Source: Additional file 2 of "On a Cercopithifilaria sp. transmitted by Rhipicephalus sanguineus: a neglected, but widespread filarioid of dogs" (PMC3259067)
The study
The authors collected skin samples and brown dog ticks (Rhipicephalus sanguineus) from dogs in Italy, Spain and Greece, and looked for this nematode by microscopy and PCR. Its microfilariae (the earliest larval form) live in dog skin; in a tick, larvae can develop through first (L1), second (L2) and third (L3, infective) stages.

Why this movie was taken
It documents nematode material found when a tick was opened. Ticks were dissected on a slide in a few drops of saline, a drop of 1% methylene blue was added to make larvae visible, and a coverslip was placed on top. The preparation was viewed by light microscopy at 10x and 40x; which was used here is not stated. It is a single colour view with no fluorescent marker; blue comes from the dye. Tick material may share the field with the nematodes. Frame interval, duration and scale are not given, and no clock or scale bar is visible in the frames supplied.

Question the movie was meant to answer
Which forms of the nematode are present in the dissected tick, and what do they look like and do?

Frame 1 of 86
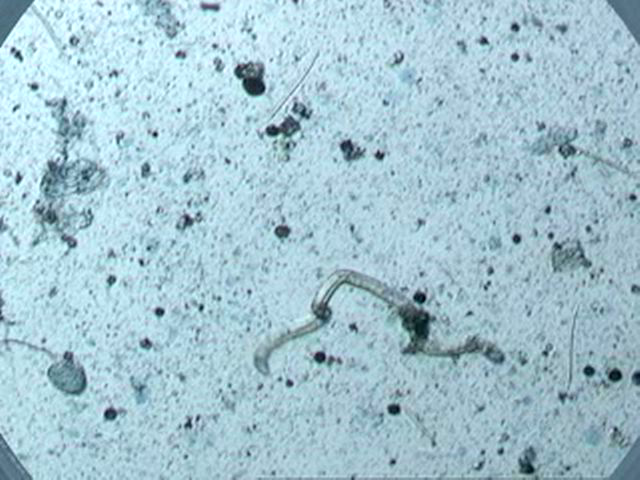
The system is a filarial nematode inside its tick vector, now spilled out of the host. In the Cercopithifilaria of dogs, a feeding tick takes up microfilariae from the skin, and these are reported to develop within the tick gut through L1 and L2 to infective L3, which reach a new dog when the tick feeds again (PMC10601261). Body-wall muscle working against a pressurised cuticle bends the worm, so active bending can separate a living larva from inert tick tissue. The movie asks which stages are present and whether they move.

At this moment the tick's tissues lie disrupted in saline. Dark round bodies scattered among fine granules are probably gut contents, digestive cells or excretory spherules, and the stalked sac may be a glandular lobule still on its duct. Two slender, nearly straight, unbranched filaments, one beside the dark clumps and one near the dark spheres, have the proportions of microfilariae. Tick fibres remain possible, since other fine threads lie in the field and one of them runs to a dark sphere. The largest candidate is a much thicker, translucent tube, sharply bent, with a knot-like fold and dark material stuck to it. It could be a later larva, but its uneven width and ragged far end also suit a collapsed tick duct or tubule. A single frame shows no movement, and without a scale bar no stage can be assigned.

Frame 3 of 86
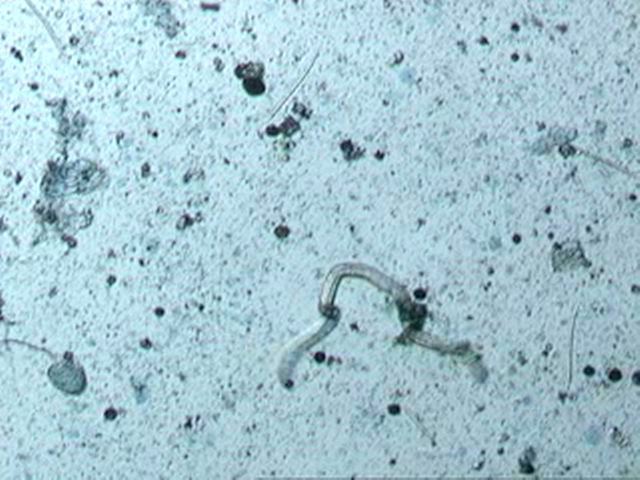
The thick tube is bending under its own power, which makes it probably a living larva. Both free ends swing the same way and draw closer together, while the middle rises from an angular bend into a rounder arch. The surrounding spheres, granules and stalked sac stay put, so neither flow in the saline nor a slide shift explains this; one end sweeps across to overlap a small dark body that has not moved. The change continues in one direction across the interval, as expected if longitudinal muscle shortens one side of the body against internal pressure. The knot and attached clump are carried along, so the clump appears stuck to the body.

This weakens my earlier idea of an inert collapsed duct. A tick tubule with muscle in its wall could still writhe in saline, so the identity stays open.

The slender filaments keep their shape and position. If they are microfilariae, they are dead, quiescent or stuck.

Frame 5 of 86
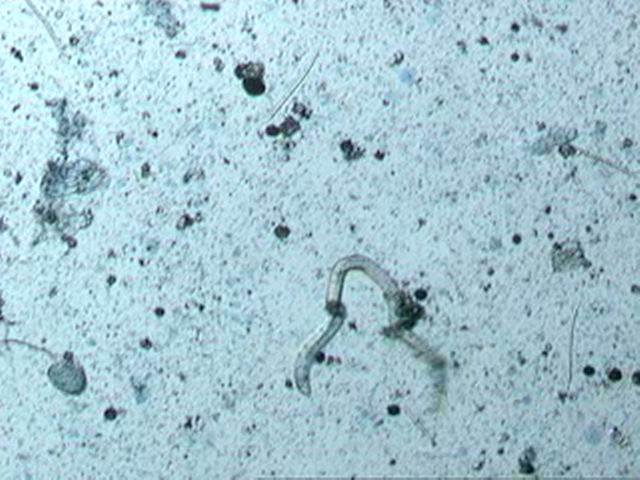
The worm is coiling more tightly: its middle arch rises and narrows while both limbs swing inward, the limb beyond the clump farther and probably faster. That end sweeps toward the other and blurs, either from speed or because it is lifting out of focus. Muscle along the inner side of the arch is probably still shortening, with the pressurised body springing into a steeper curve. Neighbouring spheres and the stalked sac hold still, so the force comes from within.

The opposite end slides off the small dark body it had covered, showing that body is separate. The exposed tip now looks smooth, closed and tapered, which favours a cuticle-bound larva over a torn tick tubule. Its thickness beside the slender filaments would suit a stage beyond the microfilaria, but does not say which.

The knot keeps its place along the body as it bends, so it is probably a fixed pinch or adhering tissue rather than a travelling muscle wave. The slender filaments remain motionless.

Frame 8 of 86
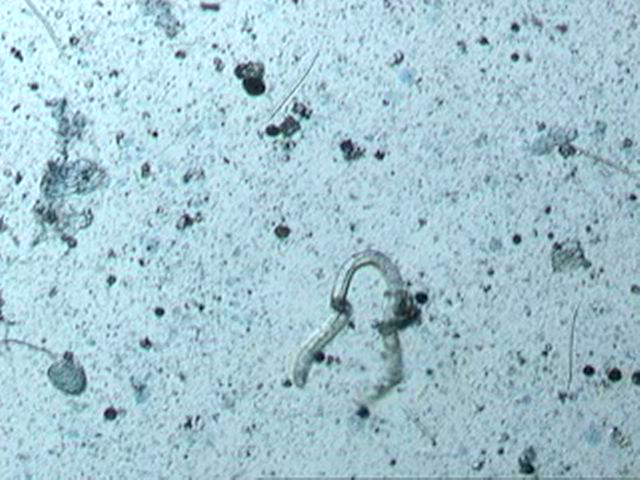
The worm is now pushing on its surroundings: the limb beyond the clump sweeps inward, meets a dark sphere and drives it along in the same direction. The sphere barely shifts at first contact and then travels with the tip, while neighbouring spheres stay put, so the worm rather than saline flow supplies the force. Local shortening of muscle on the inner side of this limb, stiffened by internal pressure, probably powers the stroke. In a tick, similar bending could help a larva press through tissue, though here it has only loose debris to push against.

The limb folds at a sharp elbow about a tenth of the body length from its end, perhaps where contracting and relaxed muscle meet or where the body is creased. The far tip itself briefly shows as narrow and tapered before blurring again, so the end is probably intact, while small fragments lie along the limb on the way to it. The opposite limb straightens only slightly, showing that the two ends are moving unequally. The slender filaments remain still.

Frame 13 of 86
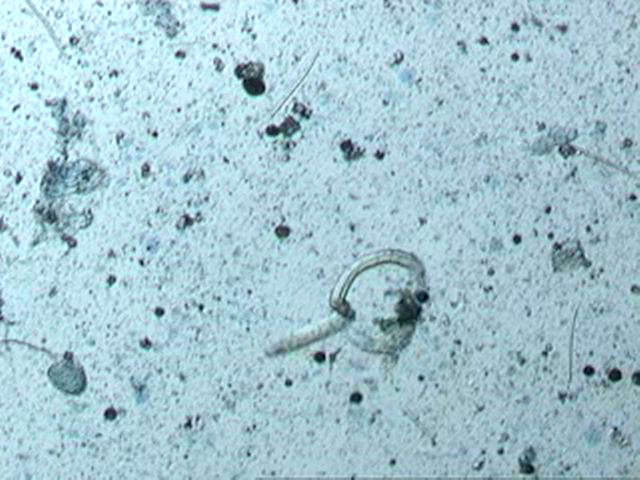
The larva is curling into a nearly closed loop while its other end swings outward, so different stretches of its body-wall muscle are probably shortening on opposite sides. The limb beyond the clump folds steadily inward until its faint, partly out-of-focus end lies near the knot. Meanwhile the arch broadens and the opposite limb sweeps away from the loop, uncovering the dark body beneath it. This opposite bending across the knot makes passive recoil of a tick tubule less likely and a living worm more so.

The knot barely moves and acts as a hinge, perhaps because the body is creased or snagged there. The pushed sphere shifts slightly and then stops once the limb leaves it, as expected where viscous drag dominates.

The clump is less firmly carried than I said: it stays nearly in place as the body moves from its inner to its outer side, so the worm has slid past it or rolled. The slender filaments remain still.

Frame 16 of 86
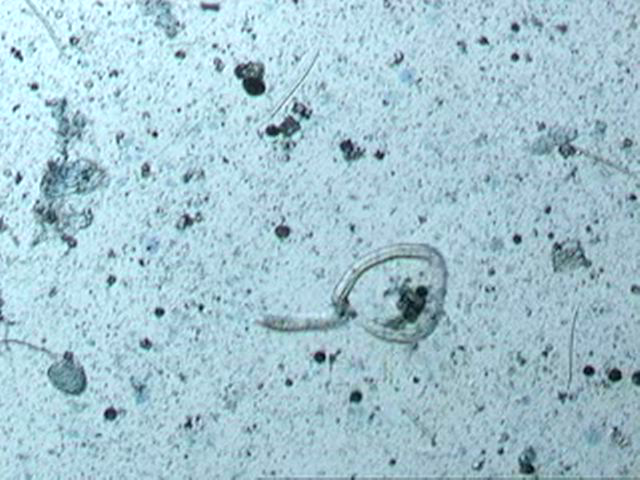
The larva is opening its loop while the other end keeps swinging outward, so the bending on its two sides of the knot still runs in opposite directions. Beyond the knot the arch flattens and its tightest curve now sits farther along the body. Muscle contraction may be passing along the worm, although relaxation near the knot would look similar. The free limb rises until it is nearly in line with the knot, slowing slightly, and the knot again holds still like a pivot.

The sharp elbow in the far limb rounds out and moves outward. That makes a permanent crease there unlikely and suits a local contraction that is relaxing or spreading. This limb also sharpens into a smooth-walled tube, probably because it has settled into the focal plane.

The dark clump shifts and turns only slightly while the body draws clear of it, leaving it inside the loop. It is therefore loose tick debris, not attached tissue. The slender filaments remain still, and the stage is still unresolved.

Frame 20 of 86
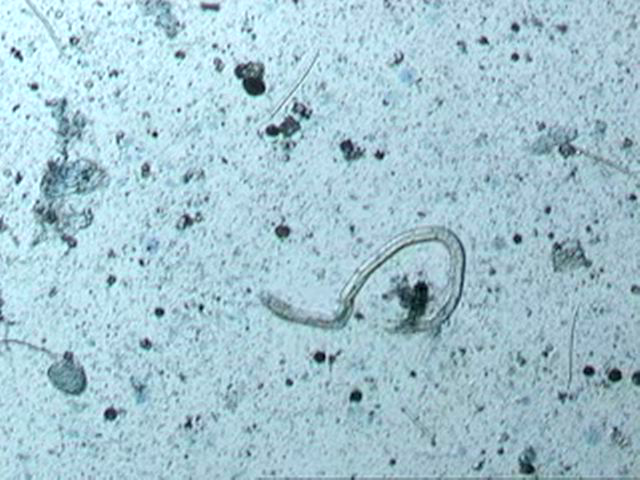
The larva is settling into an S-shape, with opposite bends on either side of the former knot, so muscle on opposite faces of the body is probably shortening in neighbouring stretches. The free limb curls up at its tip. Beyond the knot the body straightens while the arch swings upward and outward, its tightest curve staying a little over 60% of the way along the worm. That stretch is probably being held bent while the part before it relaxes; little contraction seems to be passing along the body here.

The knot itself opens into a smoother bend, leaving a small dark particle beside it. It is therefore not locked shut, but the bend keeps its place along the body, about a quarter of the length from the free end, so a flexible or weak spot there remains possible as well as a local muscular bend.

The far end draws back from the knot and slips against the lower edge of the clump, whose dark upper part turns more upright. The worm is probably stirring it, since nearby spheres stay still. The slender filaments remain motionless.

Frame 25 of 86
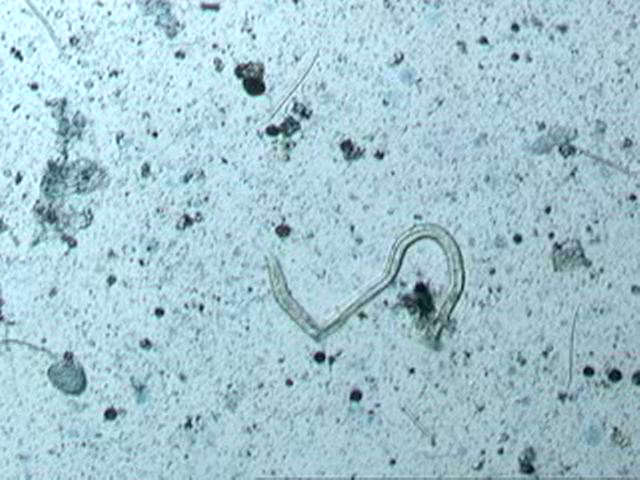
The larva is sharpening its S-shape into a zigzag, as both ends swing away from the postures they held before. The free limb sweeps upward around the bend at the former knot, which closes into a sharp V, while a second bend of the same sense appears farther along, just before the arch. Muscle shortening on that face has probably spread toward the arch, where the opposite face stays contracted and the curve narrows. The body is nearly straight between these two bends.

The V lies at the same place on the body as the knot did, about a quarter of the length from the free tip. A weak point that repeatedly buckles would fit, as would repeated local contraction there.

The far end uncurls from beneath the clump and swings outward, and a ragged projection stands out on its outer side, about a tenth of the body length short of the tip. It moves with the worm, so it is probably attached, either as tick tissue or as loose cuticle. The free tip now looks slender and tapered, but this does not identify the stage. The thin filaments remain still.

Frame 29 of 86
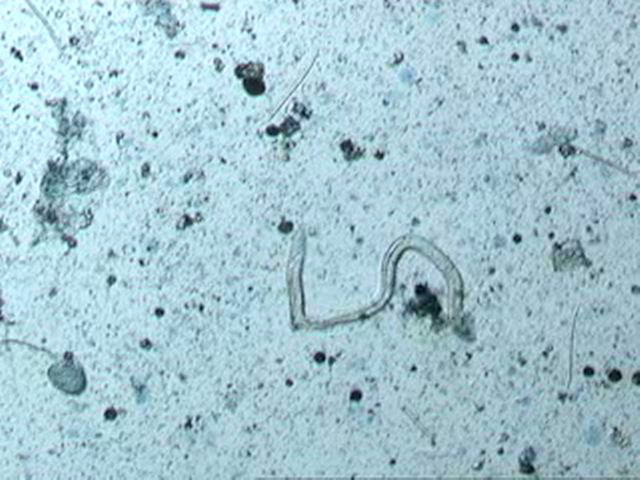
The larva's main bend is now the one between the V and the arch: muscle there is probably shortening further, swinging the whole free side of the body around as one piece. The V keeps nearly the same angle while both of its limbs rotate together, so little active bending is needed at the V itself. That favours a weak point or fold held in place, although sustained local contraction would look the same. Since the V had opened smoothly earlier, it is not a permanently locked crease.

The free limb straightens and its tip sweeps up against a small dark body, nudges it slightly, then slips past, while nearby spheres stay put. This again shows the worm applying force.

On the other side the arch's outer limb flattens and the far end swings outward. A faint, ragged mass travels with that end, supporting snagged tick material, though it may hide an out-of-focus tip. The clump barely shifts. The thin filaments remain still.

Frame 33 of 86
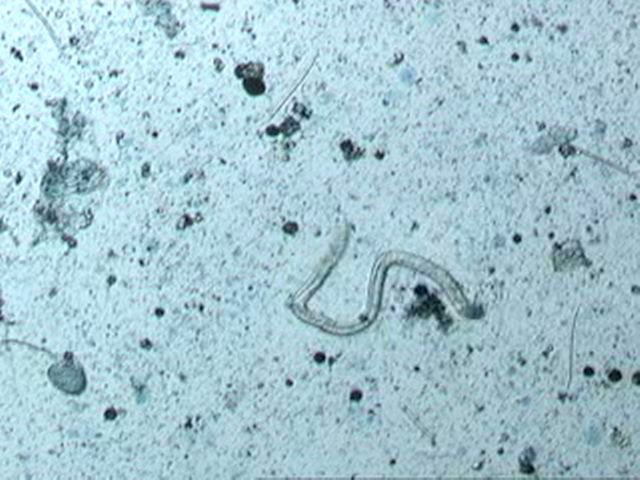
The larva is deepening the bend between the V and the arch, probably because muscle shortening there continues on the inner face. That stretch bows from nearly straight into a rounded trough, swinging the free limb steadily toward the arch. The V again rotates almost unchanged, further supporting a fold or weak point carried passively. The free limb now curves the opposite way toward its tip, so muscle on the other face is probably active there.

Beyond the arch, the far limb straightens and swings outward. A dark tuft travels at its end while a gap opens to the clump. The tuft belongs to the worm, most simply as its own end tilted out of focus together with the ragged material near it.

The small dark particle at the trough stays fixed as the body bends past it, so it is separate debris. The sphere the free tip nudged creeps after the departing limb, probably drawn by viscous drag. The thin filaments remain still.

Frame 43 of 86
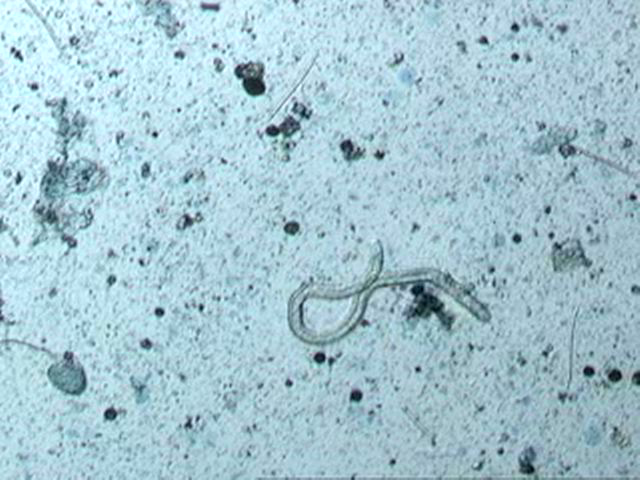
The larva has folded back until its free limb touches or overlaps the limb leading to the arch, closing a loop, because bending toward one face now extends from the former V through the neighbouring trough. Muscle along that inner face is probably shortening together. The free limb sweeps in quickly, then slows as its tip curls the opposite way and turns aside from the other limb. Each limb can be followed as its own curve, so they meet or slightly overlap rather than cross, and neither is visibly shoved aside.

The V spreads into a rounded turn, so this region is not locked at one angle and local contraction probably helps to bend it. Ragged projections still mark the place on its outer side, about a quarter of the body length from the free tip. Something is therefore probably fixed to the body wall there, perhaps tick tissue or the edge of a loose cuticle.

Meanwhile the arch flattens and curving spreads toward the far end, as if the arch muscle is relaxing. The dark tuft there gives way to a smooth, blunt, closed end as the tip levels into focus, with ragged bits remaining a short way behind it. Both ends look intact, further supporting a larva over a tick tubule. The thin filaments remain still.

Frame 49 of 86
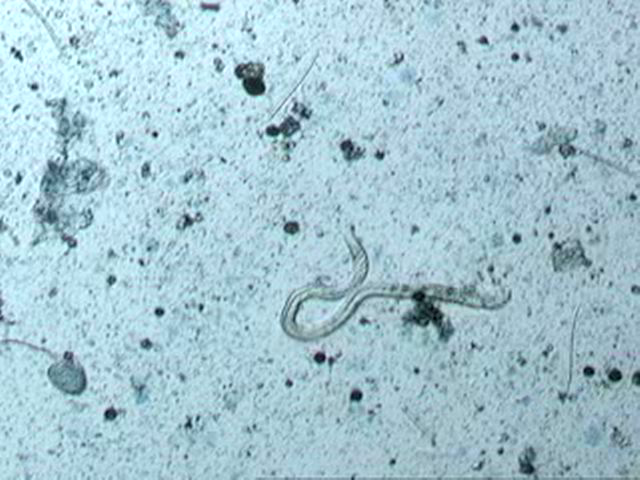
The larva is uncurling at both ends while its central turn persists, so muscle is probably changing state region by region rather than the whole worm relaxing. On the far side the arch disappears: that limb swings until nearly straight across the top of the clump, and its blunt end hooks the opposite way. This suits contraction of one face giving way to the other. Elastic recoil could straighten the limb but would not easily produce the reversed hook.

The free limb draws back, moving most early on, and its tip bends toward the former V. The two limbs now lie side by side, each following a continuous curve, as expected if they had only touched or overlapped.

The free end tapers more than the far end, which may be true head–tail asymmetry or just tilt. Oblique lines near it could be cuticle wrinkles or internal anatomy. Neither settles the stage. The thin filaments remain still.

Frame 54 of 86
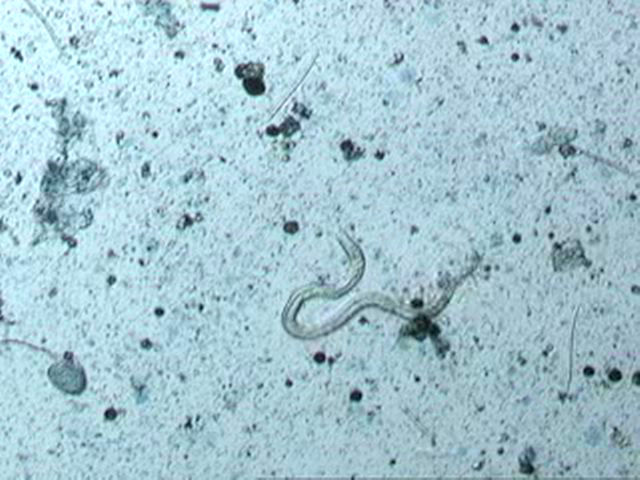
The larva is throwing its far limb into a new S-curve, with muscle on opposite faces probably shortening in neighbouring stretches. The limb lay almost straight over the clump with only its tip hooked; the tip now opens while a bend of the same sense deepens at the clump, swinging the end toward the free limb. An opposite crest rises between the clump and the central turn, which holds its shape. The deepest bend on this limb now lies well inward of the tip. Either bends can run both ways along this worm or local contractions start independently.

The deepening trough presses the clump ahead of it, while the dark sphere on its inner side shifts less, showing these are separable tick debris. The far limb looks ragged again at its usual place short of the tip, where projections move with the body, and loose granules lie around the tip itself. The free limb barely moves, and the thin filaments stay still.

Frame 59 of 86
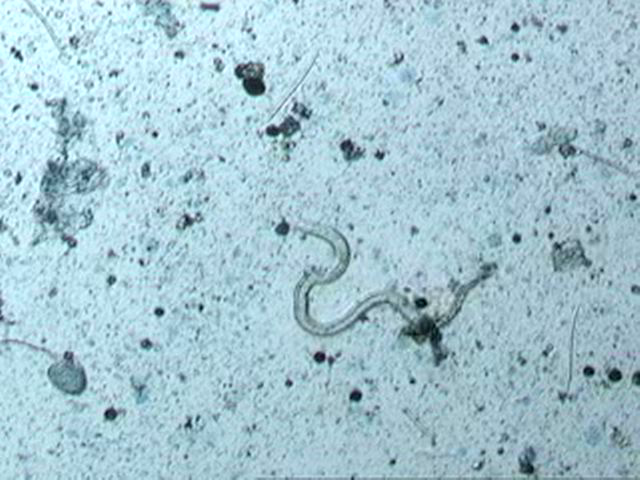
The larva is extending its free end while its other bends change depth, so muscle is probably tightening and relaxing within separate stretches of the body wall. The free tip sweeps steadily outward as the limb behind it arches over. The central turn broadens, while the crest beside it narrows. Both move across the slide, but each keeps nearly the same position along the worm, the turn near 40% and the crest near 63% of the way from the free tip. This fits bends held in place along the body better than one wave passing down it. In C. elegans, it is bends propagating along the body that generate thrust (PMC6145852), which may be why this worm makes no clear overall advance.

The small dark body beyond the tip stays still until the tip nears it, then is pushed ahead.

The far limb swings outward and bends oppositely near its end. The ragged projections travel with it, still about a tenth of the body length short of the tip, so they are probably attached. The thin filaments remain still.

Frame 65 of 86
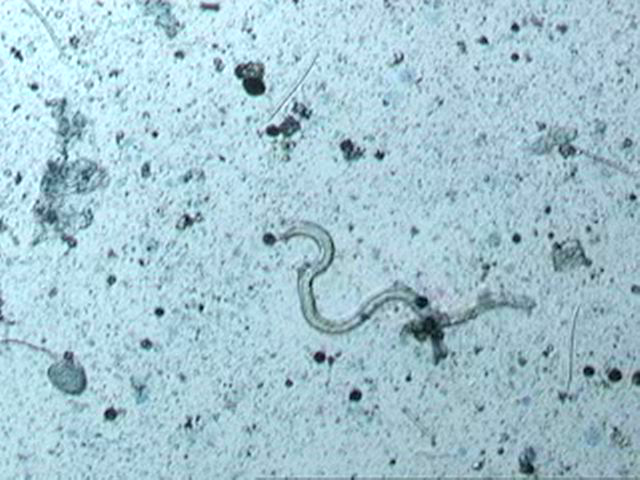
The larva is stretching out its far half while its bends keep their places along the body, so muscle is probably adjusting the depth of standing bends. The crest beyond the central turn moves across the slide until the body touches or overlaps the sphere beside the clump, and the central turn shifts slightly the same way, yet both stay at about the same fraction of the body length. The shift therefore comes from the worm opening out and carrying its bends with it, and not from a wave running along it.

The far limb sweeps outward, quickly at first and then more slowly, unfolding into a shallow S as its earlier bend relaxes or is opposed by muscle on the other face. Loose granules stay behind as its tip leaves, exposing a smoother, blunt end, while the ragged projections a little behind the tip go with the limb. They are attached and the granules are not.

The free tip steadily pushes the small dark body ahead of it. Because the two ends move apart while the clump region barely shifts, the worm is spreading out more than crawling. The thin filaments remain still.

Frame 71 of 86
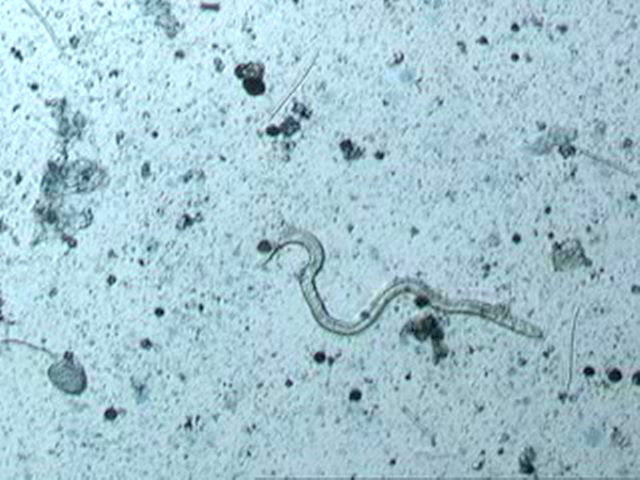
The larva is still opening out, with its central turn and the crest beyond it drifting across the slide toward the far end but moving hardly at all along the body. The muscle driving these bends is probably holding them in place while the far limb swings. That limb lifts clear of the clump, flattens, then curves down in the opposite sense, steadily sweeping its tip across. Clump and sphere barely move, confirming they are loose tick debris.

A ragged collar on the far limb keeps its distance from the tip throughout the swing, and a paler, narrower, blunt end projects beyond it. A second set of projections stays about a quarter of the body length from the free tip. In C. bainae, a dog Cercopithifilaria that develops in brown dog ticks, L2 carry the cast cuticle of the first moult at both the front and hind ends (PMC10601261), so loose cuticle is a good candidate. Snagged tick tissue or dissection damage would look similar.

Late in the interval the free tip hooks past the small dark body as a fine point. The same larvae have a rounded front end and a conical tail, so the free end is probably the tail and the blunt far end the head. The thin filaments remain still.

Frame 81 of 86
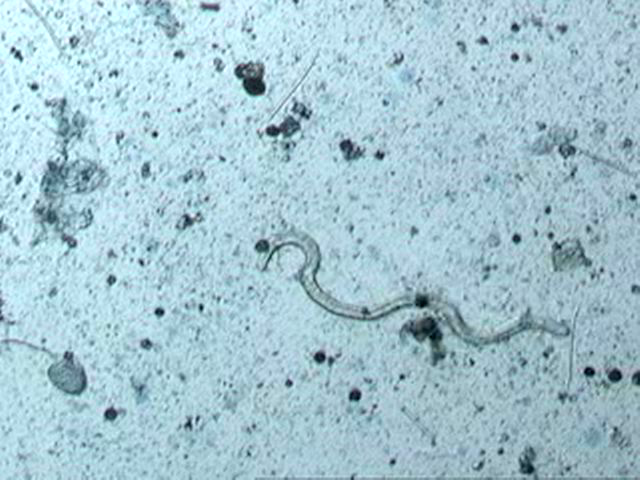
The larva is relaxing its middle while it bends more beyond the clump. The central turn becomes shallower, the crest beyond it drops onto the dark sphere, and a new trough forms past the clump. Muscle shortening has probably switched from one face to the other in that last stretch. The turn and crest do not advance along the body, and the crest ends slightly nearer the free tip, so this is again a change in depth of fixed bends and not a wave running toward the far end. The free end's hook hardly changes. With the sphere and clump almost fixed, the worm is slipping in saline more than crawling.

The far end flexes sharply at the ragged collar, then swings outward while the collar moves less than the tip. The whole worm jumps at the moment of the flexure, so frames may be missing and its speed cannot be trusted. The end beyond the collar moves independently of it and is more likely muscular body than empty cuticle, although rotation of the body behind it could also carry a flexible flap. The collar remains attached, but whether it is shed cuticle or tick tissue is unclear. The tip nearly reaches a thin filament, which stays still.

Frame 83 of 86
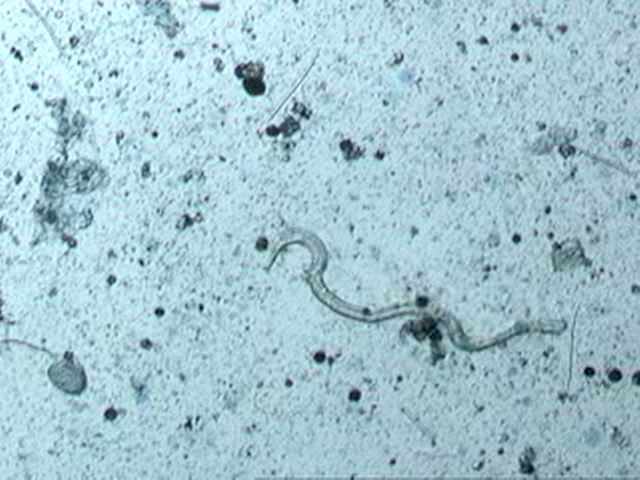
The larva's free half now joins the movement: its hook shifts sideways a little, slowly at first and then faster, drawing the fine tip slightly away from the dark body it had pushed. The hook keeps its depth and its place along the body, so it is probably carried by bending farther along and not by contraction passing through it. The neighbouring shallow turn slides past a small dark particle that stays fixed, while the crest drops clear of the sphere toward the clump.

Past the clump the trough deepens at the same place on the body and shifts slightly inward across the slide. Local contraction, or the two ends being drawn toward each other, would explain this.

The far end straightens as its sharp flexure at the collar opens, probably because muscle there relaxes or the opposite face shortens. The collar's projecting edge stands out less but is still visible as a bump at the same distance from the tip, as if a flexible flap has folded or rotated. Shed cuticle and tick tissue both remain possible. The thin filaments stay still.

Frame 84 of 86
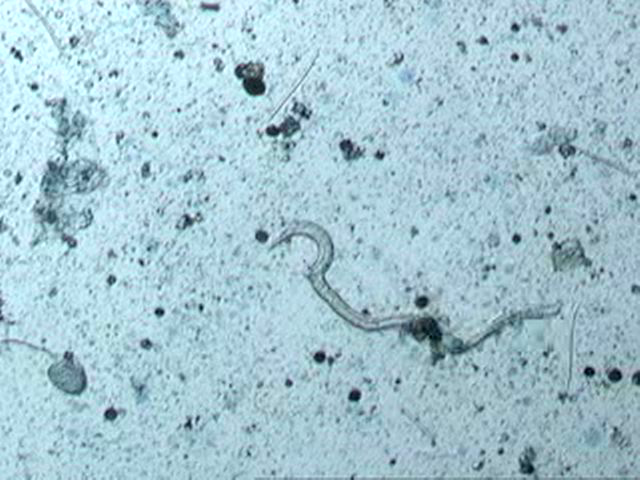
The larva swings its free end back while its far end swings sideways, so muscle on the inner face of the hook is probably relaxing or being overpowered by the opposite face. The fine tip swings back toward the small dark body, which shifts the same way; the worm has probably pushed it again, reversing the slight withdrawal I described last time. Every part of the worm moves unusually far in this single step while the debris stays put, so frames may be missing here and the change may have been slower than it looks.

The middle of the worm slides off the fixed particle and away from the sphere until the clump overlaps it. Clump and sphere hardly move, so this stretch probably passes at a slightly different depth. The trough beyond the clump keeps its place along the body, again favouring bends controlled regionally.

The ragged material moves with the far limb and shows more plainly along one side, supporting attachment plus rotation, but not distinguishing loose cuticle from tick tissue. The thin filaments remain still.

